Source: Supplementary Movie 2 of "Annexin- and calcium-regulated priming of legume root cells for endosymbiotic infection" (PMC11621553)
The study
The authors use live confocal imaging and electron microscopy in Medicago truncatula roots to study how root hairs and outer cortical cells prepare for entry of rhizobia, looking at calcium signals, cytoplasmic organisation and a calcium-binding annexin, MtAnn1.

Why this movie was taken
It helps validate the calcium sensor in the authors' system; Movie 1 is the control counterpart. It shows living root hairs of wild-type A17 inoculated with the rhizobium Sinorhizobium meliloti. For this experiment the text describes root hairs of the nodulation-susceptible zone, just below the infection zone, 1-4 days after inoculation; the exact day for this movie is not given. Red is NR-GECO1, a nuclear calcium sensor that is brighter when calcium rises, overlaid on a grey transmitted-light image. Single panel, 140 frames. The methods give one image every 5 s for 10-15 min; no clock or scale bar is visible in the frames supplied.

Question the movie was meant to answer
How does the nuclear calcium signal in individual root hairs behave over time after inoculation with rhizobia?

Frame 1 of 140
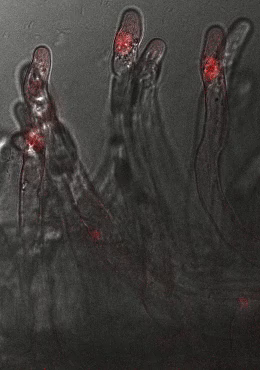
These are Medicago root hairs, single tubular outgrowths of epidermal cells and the usual entry point for rhizobia. Work in this and related legumes shows that rhizobial Nod factors are perceived by LysM receptor kinases at the plasma membrane. The signal reaches the nucleus, where channels including DMI1 and CNGC15 release calcium from the nuclear envelope and the pump MCA8 reloads the store. The resulting spikes, typically a minute or two apart, are decoded by the kinase CCaMK, which switches on infection and nodulation genes. NR-GECO1 reports that calcium inside each nucleus, and imaging every 5 s should resolve individual spikes, showing whether each hair keeps its own rhythm.

At the start, the nuclei differ. Those in the central and right-hand hairs are bright and lie a short way behind the rounded tips, a position consistent with hairs that are still growing or responding to bacteria. Another bright nucleus lies farther back in the left-hand cluster, while the nucleus nearer that cluster's tip is only faintly labelled, as are two nearer the root body. The bright ones may have been caught in a calcium rise, but sensor expression and focal depth also set brightness, so one frame cannot establish spiking. No infection thread can be identified here.

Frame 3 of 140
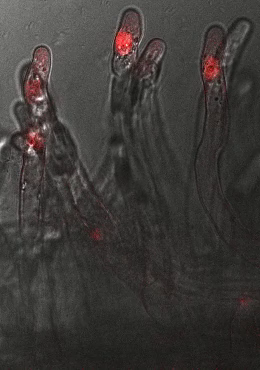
The central hair releases calcium into its nucleus. Its NR-GECO1 signal jumps within a single frame, about 5 s at the stated rate, and is still high a frame later. A rise that steep fits nuclear-envelope channels opening together, probably helped by calcium-triggered release, since pumping alone would fill the nucleus more gradually. The brightness seen at the start was therefore its baseline, not a peak.

The nucleus nearer the tip of the left-hand cluster follows one frame later. It starts dimmer, but its signal also more than doubles, so in proportion its release matches the central one. The short hair beside the central one brightens faintly at the same frame. The right-hand nucleus and the one farther back in the left cluster hold nearly steady, as do the two near the root body. That argues against a change in illumination or focus across the field and suggests each nucleus fires on its own schedule. The near-coincident starts could be chance, and repeated spiking is not yet shown.

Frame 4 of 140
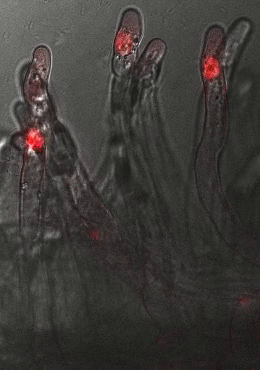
The nucleus farther back in the left-hand cluster now releases calcium: NR-GECO1 goes from patchy to bright across the whole nucleus in one frame, about 5 s at the stated rate. This matches the abrupt onset seen earlier in the central hair and again suggests that many envelope channels open together. The right-hand nucleus brightens more modestly, which could be a small rise or the start of a larger one.

Meanwhile, calcium falls in the central nucleus, which is clearly dimmer but still labelled. Release has probably slowed, letting buffering and pumping back into the store (MCA8 in other work) pull free calcium down. The nucleus nearer the left cluster's tip drops back to about its starting level, so it has completed a spike that doubled its dim signal and cleared within about one frame of its peak.

Neighbours moving in opposite directions while the hair outlines stay sharp make a field-wide focus or illumination change unlikely, and support separate timing in each cell. No nucleus has yet clearly repeated a spike.

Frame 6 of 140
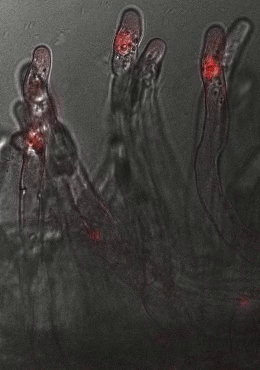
The nucleus farther back in the left-hand cluster is now clearing the calcium it released. NR-GECO1 drops sharply in the first 5 s and further in the next, leaving a dimmer, patchy nucleus. The rise took a single frame and the fall is spread over at least two, the asymmetry expected if many channels open together and then slower pumping and buffering, plus the sensor's own calcium unbinding, bring the signal down. In other work, MCA8 returns this calcium to the store, which must refill before the next spike.

The right-hand nucleus climbs further, to about 70% above its starting level at frame 5, and is close to that level again by frame 6. It has therefore fired a spike of its own, with a rise spread over two frames. The central nucleus has returned to its starting level. Beside the tall left-hand hair a diffuse signal brightens at frame 6, probably from an out-of-focus nucleus in a hair behind. Granules behind the right-hand nucleus shift position, consistent with active cytoplasmic streaming in a living hair. No nucleus has yet fired twice, so rhythm remains untested.

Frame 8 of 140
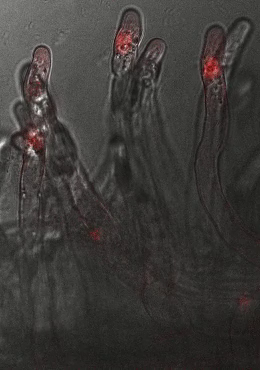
The nuclei are between calcium releases. No hair fires in these 10 s or so, and the NR-GECO1 changes are no larger than frame-to-frame flicker. The nucleus farther back in the left-hand cluster has stopped dimming, so most of its fall was over within about two frames of its peak. The central nucleus likewise holds its lower level. Both probably sit near resting calcium while their stores refill, though these frames cannot show refilling. The right-hand nucleus stays the brightest without spiking, which suggests that sensor amount or focal depth, rather than raised calcium, accounts for much of its signal.

The cytoplasm stays active through this pause. Granules and strands rearrange behind the right-hand nucleus and inside the short hair beside the central one, and refractile material shifts between the two left-hand nuclei. Such movement, usually driven by myosin along actin, shows the hairs are alive, so the quiet is not a sign of damage.

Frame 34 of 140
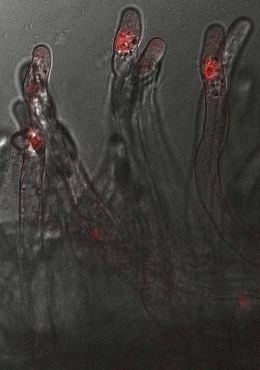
The hairs are now spiking repeatedly. In about two minutes the central nucleus fires at frames 11, 19 and 28, the rear nucleus of the left-hand cluster at 11, 17, 24 and 32, and the right-hand one at 13, 24 and 32. The nucleus nearer the left cluster's tip rises at 10, 18, weakly at 25 and at 31-32, and the short hair at 11, 17, 26 and 33. Each signal roughly doubles and is back near baseline within about two frames, so stores refill and discharge again within 30-55 s. That is quicker than the 100-120 s reported with this sensor under purified Nod factor (PMC5835324) or the 50-100 s called typical for Medicago (PMC6539980), if the stated frame rate holds.

The rear nucleus runs faster than the central one, about 35 s against 43 s. It trailed by two frames in the first round, fires with it at 11, then leads by two and by four. Such drifting phase is expected of separate oscillators with different periods.

The two nuclei near the root body stay flat, which makes a shared imaging cause unlikely. The hair outlines barely change, so this signalling runs without obvious growth or curling.

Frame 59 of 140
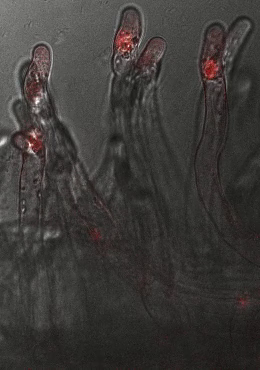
The hairs keep cycling calcium through their nuclei, and the interval varies from one cycle to the next. The central nucleus fires at frames 35, 46 and 54, so its gaps are 35, 55 and 40 s. The rear left nucleus fires at 38, 46 and 55 (30, 40 and 45 s) and the right-hand one at 40, 50 and 56 (40, 50 and 30 s). All three are near baseline by frame 59, so clearance keeps pace with release. Uneven gaps are expected if channel opening is partly random, and they mean that no hair keeps a strictly fixed period.

The rear nucleus, which had been gaining on the central one, now fires with it at 46 and one frame after it at 55. Their phases wander past each other, so a joint spike alone is weak evidence of coupling.

The nucleus nearer the left-hand cluster's tip fires at 40 and, strongly, at 52, a 60 s gap. The short hair fires at 39, 46 and 52, so the tip nucleus stays silent for one of its spikes yet matches the others within a frame.

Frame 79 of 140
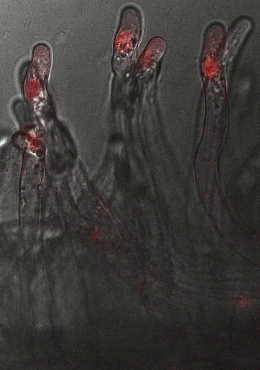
The hairs continue in discrete spikes, each near its own average pace. The central nucleus fires at frames 61, 70 and 77 (gaps of 35, 45 and 35 s), the rear nucleus of the left-hand cluster at 63 and 72 (40 and 45 s), and the right-hand one at 63, 70 and 77, a regular 35 s. The right-hand nucleus therefore coincides first with the rear one and then twice with the central one. Neighbours with similar periods would drift through such alignments by chance, so they do not establish coupling.

The nucleus nearer the left cluster's tip fires at 61, 72 and 79, and the short hair at 60, 66, 73 and 79. Every spike of the first again falls within a frame of one in the second, while it skips the short hair's spike at 66 as it did at 46. Shared timing with missed cycles is possible, but these two hairs do not touch in view, and no route for a signal is seen.

The two nuclei near the root body show no comparable spike. Resting signals and hair shapes are largely unchanged, so signalling continues without visible curling or infection-thread formation.

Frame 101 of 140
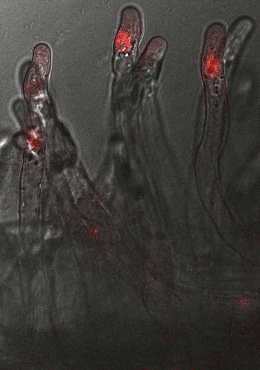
The hairs go on releasing nuclear calcium, and their paces now differ clearly. The right-hand nucleus is the quickest, firing at frames 83, 88 and 95 with gaps of 30, 25 and 35 s. The central one fires at 86, 92 and 100 (45, 30 and 40 s) and the rear left one at 80, 87 and 96 (40, 35 and 45 s). The central and right-hand nuclei fired together at 77, but the right-hand one is then five frames ahead at 95, so the alignment has dissolved, as expected of uncoupled rhythms.

The right-hand hair averaged about 45 s per spike up to frame 50 and about 32 s since. Its store may be refilling faster or its release threshold falling, but neither the central nor the rear left nucleus shows a clear speed-up, so the cause is probably local to that hair, or chance.

The short hair fires at 86, 93 and 100 at an even 35 s. The nucleus nearer the left cluster's tip joins it at 92 and 100 but not at 86, so its spikes still fall on the short hair's beat. NR-GECO1 reports strong spikes throughout, with no visible curling or infection thread.

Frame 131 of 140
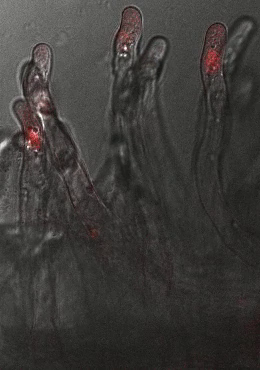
The hairs are still spiking at the same pace. The right-hand nucleus fires at frames 102, 108, 115, 123 and 129 (30-40 s apart), the central one at 108, 116 and 125 (40-45 s) and the rear left one at 103, 111, 116 and 126 (25-50 s).

Focus shifts between about frames 100 and 115. The central nucleus, short hair, tall left-hand hair and root-body nuclei all dim together, so the weaker spikes need not mean weaker release. The newly sharp outline shows that the "rear" nucleus sits just behind the tip of its own shorter hair. Beside the tall left-hand hair, spikes appear farther from its tip at 107, 117 and 125. A diffuse signal there already flickered on its own schedule at frames 6, 15, 25, 54, 64 and 98, so the shift has probably revealed the nucleus of a hair behind.

The apical cytoplasm of the central and right-hand hairs now brightens with each of its own nucleus's spikes and stays within the hair wall, so some sensor probably reports calcium outside the nucleus. No curling or infection thread is visible.

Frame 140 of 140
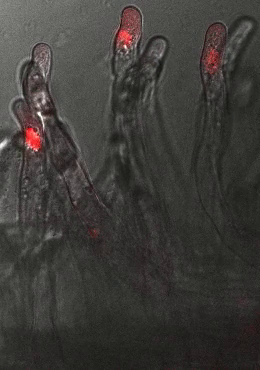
The hairs are still spiking on a cycle of about 35-40 s as the movie ends. The central and left-hand short-hair nuclei release calcium together at frame 133, are near baseline by 135, and rise again together at 140. The right-hand nucleus spikes alone at 137, eight frames after its last, and has recovered by 139. The nucleus revealed beside the tall left-hand hair rises at 133 and 139. Seven or eight frames are again enough to reload a store for another strong release.

The central and short-hair nuclei also coincided at frames 11 and 46 and were up to four frames apart in between. The two late joint firings are therefore more likely drifting phases meeting than coupling, and the offset right-hand hair argues against field-wide synchrony.

The central nucleus is brighter at 140 than at 133, though still below its spikes before the focus shift, so this view cannot tell whether its release has changed. In other Medicago work, spiking turns fast and regular as bacteria begin to cross into a cell (PMC6539980). Bacterial entry is therefore possible, but no infection thread or curling is visible here.

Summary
Root hair nuclei repeatedly release calcium and clear it again. In other work, Nod factor perception leads to release through nuclear-envelope channels (DMI1, CNGC15), the pump MCA8 returns calcium to the store, and CCaMK decodes the spikes (PMC9060481). NR-GECO1 shows the calcium side of this cycle. Each spike roughly doubles the nuclear signal, rises over one or two frames (5 s each at the stated rate) and is nearly gone two frames after its peak. At this sampling most spikes look nearly symmetric, so the fast opening and slower removal known elsewhere are only partly resolved.

In 11.6 min the right-hand nucleus spikes 19 times, the central one 18 and the left-hand short-hair one 19, counting the rises at the last frame. The short hair beside the central one spikes 15 times and the tall left-hand hair 12 times up to frame 100, after which a focus shift hides both. Two faint nuclei near the root body show no spikes. No curling or infection thread appears, so these hairs signal without visible infection.

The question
After inoculation, nuclear calcium in individual hairs oscillates as brief spikes from a sustained baseline, without stopping. Mean intervals are about 35 s (short hair), 37 s (right-hand), 38 s (left-hand short hair), 41 s (central) and 44 s (tall left-hand), with single gaps of 25-65 s. Each hair keeps its own timing: lags between the central and left-hand short-hair nuclei drift from zero to four frames, so joint spikes such as those at 133 and 140 are probably chance meetings. In the control, Movie 1, nuclei show only occasional, irregular rises and slow drift, with no spike train. That supports dependence on rhizobia, though it is one control field. About 36 spikes are thought necessary to activate symbiosis genes (PMC9060481), so the movie covers roughly half of that.

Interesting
First, the spiking is fast. This sensor gave 100-120 s under purified Nod factor (PMC5835324), and 50-100 s is called typical for Medicago (PMC6539980). In other work fast, regular spiking marks the start of transcellular infection (PMC6539980), so these hairs may be near bacterial entry, or live rhizobia may simply drive them harder. The right-hand hair also averages about 45 s up to frame 50, 32 s to 108, then 36 s, while the others show no clear trend. I am confident of the fast pace if the frame rate is right, less so of the trend. Longer recordings with labelled rhizobia would test it.

Second, every spike of the tall left-hand hair up to frame 100 falls within one frame of a spike in the short hair beside the central one, while it skips three of that hair's spikes. This could be a shared beat with missed cycles, or chance, since it is the best of ten pairs compared. My confidence is low. Longer recordings of many hairs would separate these.

Third, the apical cytoplasm of the central and right-hand hairs often brightens with its own nucleus's spikes, most clearly after the focus shift, and the signal stops at the hair wall. Cytoplasmic calcium seen by sensor outside the nucleus fits this better than nuclear blur, although this sensor was reported as undetectable in the cytoplasm (PMC5835324). A dual cytoplasmic and nuclear sensor would test it.

Fourth, the right-hand nucleus moves tipward by nearly half its length from about frame 50. Less than half of that comes before the focus shift, so I trust only a small true movement.

